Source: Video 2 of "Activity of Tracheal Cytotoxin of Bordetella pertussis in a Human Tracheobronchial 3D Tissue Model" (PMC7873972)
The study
The authors grow human airway mucosa models (hTBM) from primary tracheobronchial epithelial cells and fibroblasts on a porcine small intestinal submucosa scaffold under airlift. They test what purified tracheal cytotoxin (TCT) and E. coli LPS, alone or together, do to the tissue.

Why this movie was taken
It is the pre-treatment recording of a model that was then to receive 3 µM TCT on its apical side for 24 h; no toxin is present yet. It belongs to a set of movies of cilia taken before and 24 h after each treatment. Single grey-level panel, no fluorescent marker; the pinned model is submerged in medium at 37°C and filmed with a 40×/0.80 water immersion objective. Recorded at 100 frames per second for 10 s, 640 × 480 pixels; many frames in the file are repeats. No scale bar or clock. The paper does not say what the small black spots are.

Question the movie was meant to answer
Where in the field is there ciliary movement, and how fast and how regular is it, before any toxin is added?

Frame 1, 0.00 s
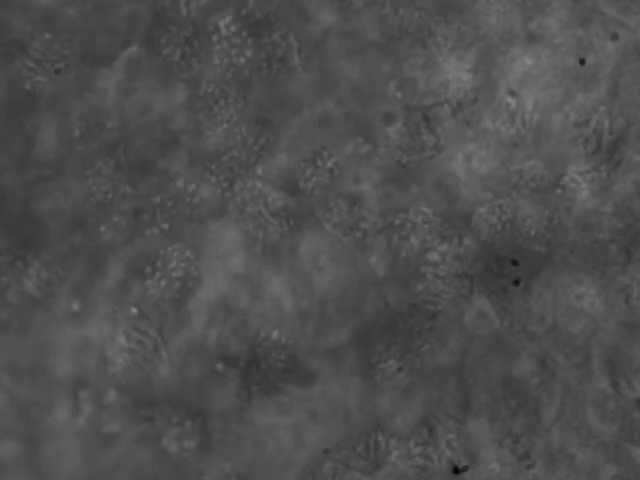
This is the apical face of a human airway epithelium rebuilt from primary cells over a fibroblast-seeded scaffold. In such mucosa, multiciliated cells each carry some hundreds of motile cilia, whose axonemal dyneins burn ATP to slide microtubule doublets and bend the shaft in a fast power stroke and slower recovery stroke. Other human airway preparations average about 9 (PMC5364668) to 18 (PMC5799192) beats per second. Secretory cells between them supply mucus, and basal cells beneath renew both.

The tissue is about to receive tracheal cytotoxin, a peptidoglycan fragment shed by *B. pertussis*. In hamster airway, it works with LPS to make secretory cells produce nitric oxide, which damages their ciliated neighbours; the human model asks whether ciliated cells suffer here too. This recording sets the baseline.

Before toxin, the epithelium already has many differentiated ciliated cells, unevenly spread: separate, roughly cell-sized tufts appear as clustered refractile dots where cilia are probably seen end-on, and as short parallel streaks where they lean over. The smoother areas between are probably non-ciliated cells, or ciliated surfaces outside the focal plane, since the tissue is not flat. The sharpest dark spots lie in the same places in recordings of other models, so they belong to the optics and not to the tissue. One frame cannot show which tufts beat, how fast or how regularly.

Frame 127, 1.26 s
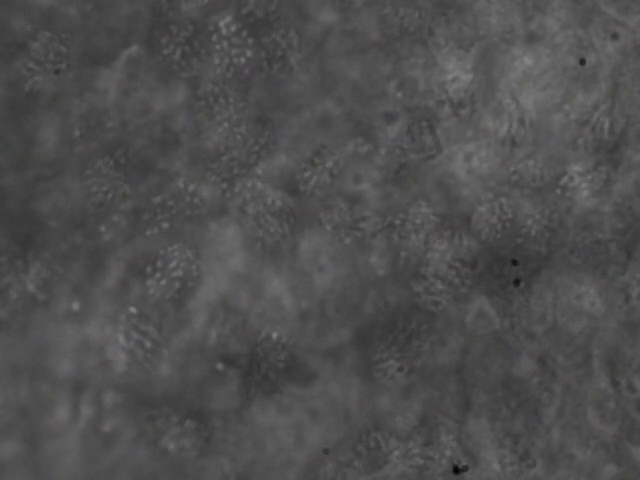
The ciliated cells are beating before any toxin arrives, and they are fast. Within individual tufts the cilia keep changing posture while the smooth tissue between them hardly shifts, so this is axonemal bending and not tissue drift. If the stated timing holds, the main cell or cells beside the paired dark spots beat about 15–17 times per second, the two neighbouring tufts near the middle about 17 and 22, and the small ring-shaped tuft about 13. Such values suit human airway cilia; cultured bronchial epithelium elsewhere averages 18 (PMC5799192).

Activity is uneven. The dotted tuft left of centre moves weakly, near 6 per second, and two dotted tufts at the field edge show no beat at all, although the streaked tuft beside them beats strongly. Those still dots may be immotile or immature cilia, or shaft bases and short projections below the moving tips. Streaks also run in different directions on different cells, so neighbours probably do not share one beat axis, perhaps because planar polarity is incomplete in culture.

Because neighbours beat at different rates, they cannot stay in step for long, which points to weak coupling between these scattered cells.

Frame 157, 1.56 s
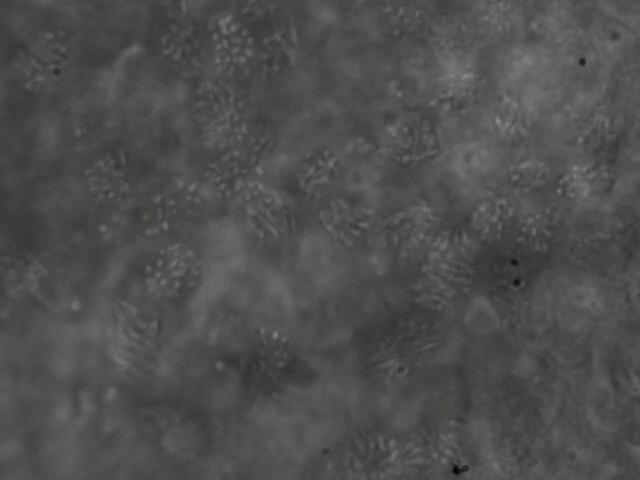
The ciliated cells keep beating, but the change from dots to streaks here comes mainly from a small shift of the focal plane relative to the tissue. Between about 1.4 and 1.6 s, tufts across the field, including the two near the middle, pass from mostly dots to short parallel shafts, and the new appearance persists over many strokes. At about 17 beats per second, the left tuft of that pair completes five cycles in this interval, so a swing from upright to leaning would have reversed many times. The plane has probably moved along the cilia, cutting the shafts at a different height; a slight vertical movement of the pinned tissue would do the same.

This supports reading dots and streaks as different views of the same cilia, although it does not show a stroke. The two dotted tufts at the field edge hold their pattern, as before.

Beat rates in the better-resolved tufts agree, within the coarse precision of so short a span, with those before the shift: the tufts beside the paired spots still beat near 16–17 per second. The cells' motor activity therefore shows no clear response while the view changes. Power and recovery strokes cannot be told apart.

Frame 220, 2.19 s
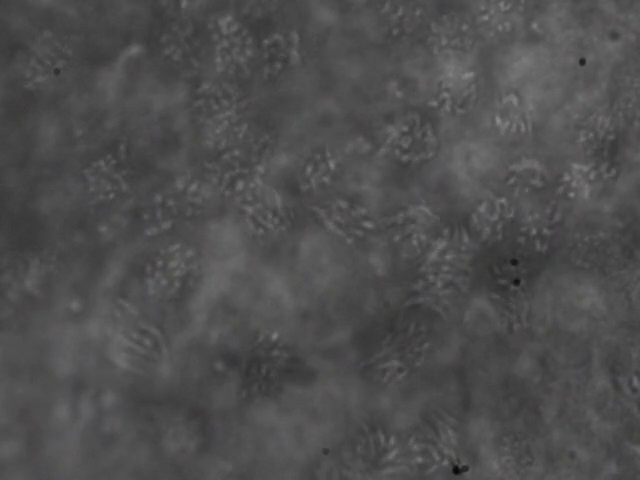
The ciliated cells keep beating, and some shafts now appear clearly curved. In the cell near the lower left, bowed shafts appear and disappear within a few hundredths of a second throughout the interval, among them long arcs at 2.08 and 2.19 s. A curved shaft fits dyneins sliding doublets along only part of the axoneme at a time, which bends the cilium where rigid rocking at the base would not. This cell's cilia cycle about 18 times per second here, so each arc is one passing posture among many beats.

The small ring-shaped tuft above the paired spots opens into an arch and closes again about 13 times per second. Beside those spots the main group keeps beating near 17, slightly faster than the shafts at its upper end.

The dotted tuft left of centre mostly keeps its layout, but its dots shift and elongate slightly at roughly 6 per second, so its cilia move slowly and over a short distance; they are not arrested.

A second small shift of the focal plane near 2.1–2.2 s sharpens some tufts and softens others, so the longer, clearer arcs at the end cannot be read as stronger bending.

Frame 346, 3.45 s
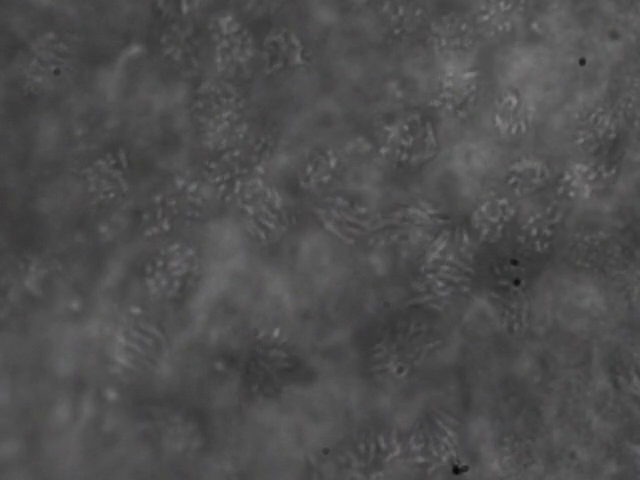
The ciliated cells keep beating, and each tends to hold its own beat axis and its own rate. Of the two neighbouring tufts near the middle, the left one's shafts mostly slant the same way whenever they lie over, while the right one's stay closer to lengthwise, even as their curvature and clarity change. That fits basal bodies anchored in the apical cytoskeleton, which fix a cilium's beat plane while dynein activity changes its posture. The left tuft beats about 16–17 times per second and the right about 22.

Alignment within a tuft is less complete. Beside the paired dark spots, the upper shafts move between steep and oblique about 15 times per second, while those below stay mostly crosswise and beat about 17. Two axes and two rates suggest two adjoining cells, or one whose basal bodies are imperfectly aligned and coupled.

The two middle tufts reach almost across their gap at 2.61 and 3.24 s, close enough for fluid coupling, yet their different rates rule out a lasting common phase, and no travelling wave is evident between them. In zebrafish nose, too, frequency differs between patches and limits synchrony to small domains (PMC9940908). The dotted tuft left of centre still barely changes.

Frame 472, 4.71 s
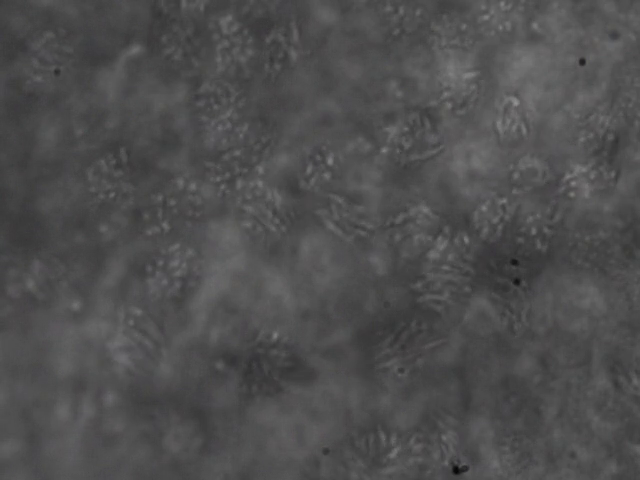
The ciliated cells sustain their beating with no visible run-down: the amount of movement in the active tufts stays level, and no clear new patch of activity appears among the smooth areas. The map of activity therefore seems stable at baseline, as expected while dyneins have enough ATP.

Posture varies within fixed axes. The right-hand middle tuft passes between mottled, lengthwise and arched patterns about 22 times per second, while its left neighbour keeps its slant and beats near 17. Beside the paired dark spots, the upper shafts again alternate between steep and oblique, at about 15.6 per second, above a mostly crosswise group at about 17, supporting two locally aligned populations, in one cell or two.

The rounded tuft above the middle pair reveals a long arc along its lower edge at 4.71 s, one posture in a fast rhythm of about 20 per second. Its marginal cilia probably have more room to lie over than those packed inside. The tuft below the middle lays out long parallel shafts too, at about 16 per second, so its dotted phases did not mean arrest. Each of these rates repeats from second to second within a few per cent, so these cells beat fairly regularly.

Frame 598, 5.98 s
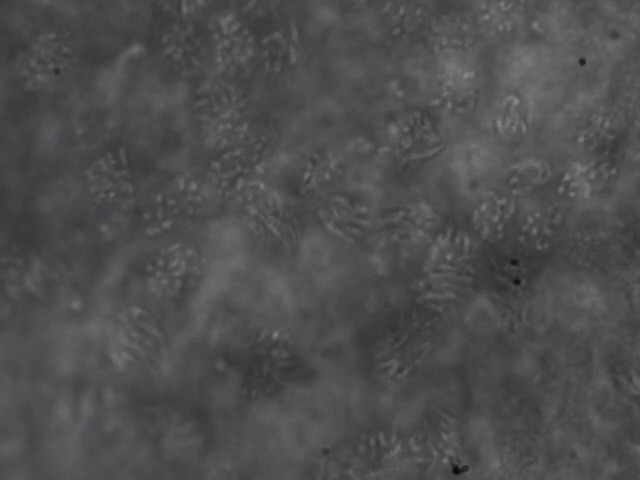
The ciliated cells beat on at their established sites, and the rounded tuft above the middle pair shows a rapid, repeating stroke along its lower edge. The long arc there is clear at 5.36, 5.46 and 5.56 s and fades in between, with a weaker return halfway through each gap, giving about 20 appearances per second. If a cilium passes through this lean twice per stroke, the true beat would be nearer 10. The arc is therefore a posture visited again and again, and gives no sign of a long rest. It appears on one side only, so a shared lean probably accompanies the freedom at the edge.

The small ring-shaped tuft above the paired dark spots alternates between closed ring and open arch about 13 times per second. The dotted tufts just below it also beat, near 12 and 14 per second, even though their dots keep much the same layout. Slow or absent beating belongs instead to the dotted tufts left of centre and at the field edge. Differences between cells thus persist before toxin, and a later comparison must allow for them.

A blurred dark particle now hangs over the gap between the rounded and ring-shaped tufts, clear by about 5.2 s and almost still.

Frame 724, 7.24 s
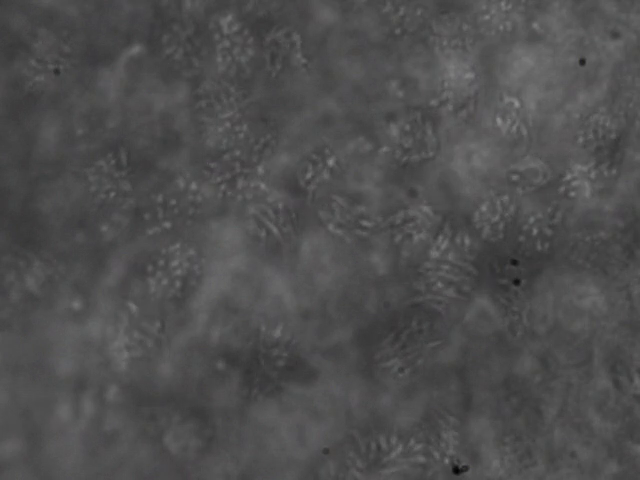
The fluid over the epithelium is probably moving, as a beating ciliated surface would make it. The blurred dark particle that hung between the rounded and ring-shaped tufts first eases down toward the cell or cells beside the paired spots, slowing between 6.6 and 6.8 s. It then sweeps about one tuft width in roughly 0.4 s to the gap between the rounded tuft and the right middle tuft, where it stops by about 7.2 s. This dash runs several times faster than its earlier drift and passes over the beating ciliated cells, so it fits a particle sinking into the fast layer near the cilia and being carried across them, although its height cannot be measured. It is a loose particle outside the focal plane, and its motion is too sustained for simple jitter. Convection in the medium remains possible, and one particle does not establish transport.

The ciliated cells beat on at the same sites and rates, the main group beside the paired spots near 17 per second and the rounded tuft's lower arc near 20. The arc's absence at 6.19 and 7.03 s is a passing phase of that rhythm.

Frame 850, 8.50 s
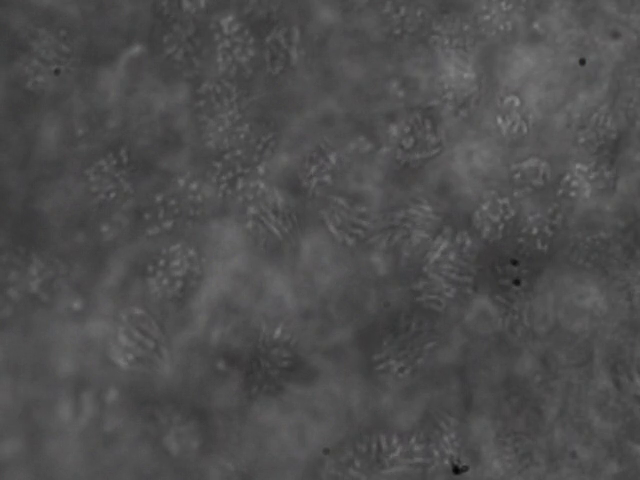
The drifting particle is still over the epithelium and has turned back. From its stop beside the right middle tuft it creeps toward where it hung before the dash, covering about half a tuft width between 7.24 and 8.50 s, while becoming fainter. A fast run one way and a slow return the other suggest a small recirculating eddy over the scattered tufts, with fast flow near some cilia and slower return flow perhaps at another height. It is not simple one-way transport. Eddies would be expected where neighbouring ciliated cells push along different axes.

The ciliated cell or cells forming the rounded tuft beat regularly. The lower arc has recurred about 20 times per second since the start, within about 2 per cent, so its disappearances at 5.35, 6.19, 7.03 and 7.87 s are samples of a fast rhythm taken at nearly the same phase, with about 17 appearances between each. Such constancy fits steady dynein switching.

The cells beside the paired spots differ, with the upper shafts near 15.7 and the lower ones near 17 per second. Neighbours therefore slide continually in and out of phase with each other.

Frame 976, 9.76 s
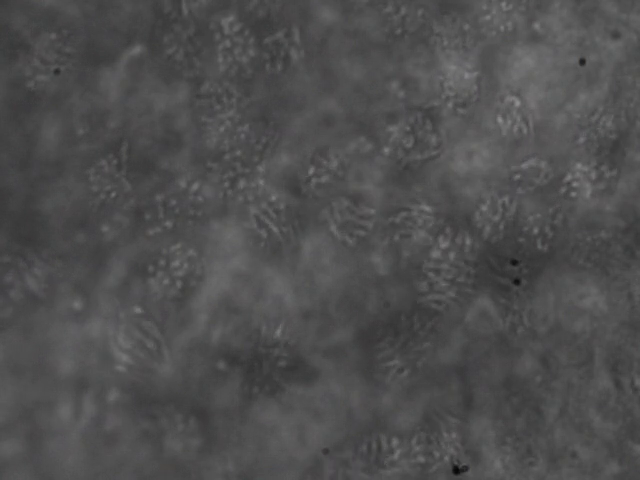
The ciliated cells keep their separate rates to the end of this interval. The rounded tuft's lower arc now recurs about 20.5 times per second, only slightly above its rate at the start, so this patch of cilia is a steady beater. Another part of the same tuft works near 15 per second, so it may belong to a second cell or to cilia only loosely coupled to the first group.

The cell or cells beside the paired spots hold about 17 per second in the lower group and 15.6 in the upper. Their longer, steep or fanned shafts at 8.71, 9.13 and 9.55 s are single moments in that fast cycle. Regularity differs between cells: the small ring-shaped tuft stays near 13 per second, whereas the cell near the lower left mixes several rates between about 17 and 21, as if groups of its cilia were not locked together.

The low-excursion tuft left of centre still moves weakly, near 5–8 per second without one clear rate, and the two dotted tufts at the field edge remain still. The blurred particle continues its slow return, reaching by 9.7 s nearly the place where it hung before its dash. Before toxin, activity remains patchy but sustained.

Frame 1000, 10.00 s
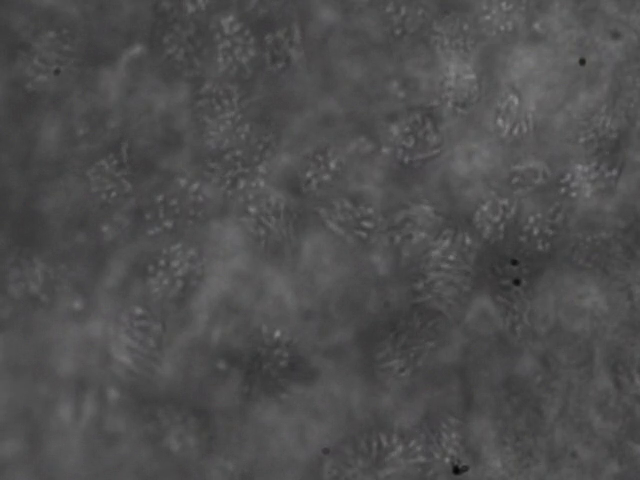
The ciliated cell or cells beside the paired dark spots now show complete beats. Their crosswise, bowed shafts are clear at 9.80 s, give way to mottled and fanned patterns, and are clear again at 9.86, 9.92 and 9.98 s, a cycle of about 0.06 s or roughly 17 beats per second. Returns seen 0.12 s apart therefore span two beats, not one. This is fast but reasonable for warm human airway cilia; cultured bronchial epithelium elsewhere averages 18 per second with a spread of 3 (PMC5799192). The rate has held near 17 throughout the recording, so this group is regular as well as fast, provided the stated frame timing is right.

The rounded tuft's arc comes and goes faster still, near 20 per second, so the two neighbours do not share a beat.

The low-excursion tuft left of centre barely rearranges, and the still dotted tufts at the field edge have not begun to beat. The epithelium thus reaches the end of its pre-toxin recording with sustained, patchy beating over a wide range of rates. A post-treatment comparison needs to account for slow, still and fast cells that were all present before toxin.

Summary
Multiciliated cells of this rebuilt human airway epithelium beat their cilia as axonemal dyneins, powered by ATP, bend each shaft. In airway this moves fluid and mucus. Before toxin, scattered tufts beat throughout the recording with no visible run-down, while smooth areas between them stayed quiet. From the first second, each active cell or patch kept its own rate, mostly between about 8 and 21 beats per second. Between 1.4 and 1.6 s, and again near 2.1–2.2 s, the focal plane shifted slightly, so tufts passed from dots (probably cilia seen end-on) to leaning shafts without a change in beating. Curved shafts at 2.08–2.19 s indicated bending along the axoneme. Individual cells held preferred beat axes, which differed between neighbours, and no travelling wave was evident between them. A blurred particle hung over the tissue, swept about one tuft width between 6.8 and 7.2 s, then crept back to nearly its former place by 10 s. At 9.80–9.98 s the tuft beside the paired spots showed complete beats about 0.06 s apart. The paired spots themselves are in the optics, not the tissue.

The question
The movie answers this. Where: in many separate tufts that together occupy very roughly a third to a half of the field, notably the middle pair, the rounded tuft, those beside and above the paired spots, and the lower-left tuft. Smooth areas and two dotted tufts at the field edge show no resolved beating, though cilia in the smooth areas could be out of focus. How fast: the median over active areas is about 15 per second; for example about 17 beside the paired spots, 17 and 22 in the middle pair, 20 in the rounded tuft and 13 in the ring-shaped tuft. These rates assume the stated timing, come from every second frame, and would misread beats faster than 25 per second; some of the highest may count two passes per stroke. How regular: most strongly beating cells hold their rate within a few per cent for 10 s, while the lower-left cell mixes several rates. Another untreated model in the same set beats near 9 per second, so models must be compared with their own baseline.

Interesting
First, neighbouring ciliated cells keep different beat axes and different rates; even the upper and lower shafts beside the paired spots differ, about 15.5 against 17 per second. This means weak coupling, perhaps with incomplete planar polarity. I am confident about both axes and rates, less so about the cause. In zebrafish nose, differing frequencies also confine synchrony to small patches (PMC9940908). Basal-foot orientation and planar-polarity protein staining on mapped cells would test it.

Second, the dotted tuft left of centre moves weakly at about 5–8 per second, and two dotted tufts at the edge do not visibly beat, while a neighbour beats at 17. They may be immature, impaired, or imaged near their shaft bases. A focal series, then staining of those cells for axonemal dyneins, could separate these; tracking them across treatment would stop them being mistaken for toxin damage.

Third, the particle's fast run and slow return suggest a local eddy above misaligned tufts, with mixing but little net transport. Confidence is moderate for the loop and low for the cause, because it is one particle and convection could move it. Tracer beads at several heights, before and after reversibly stopping the cilia, would test this.

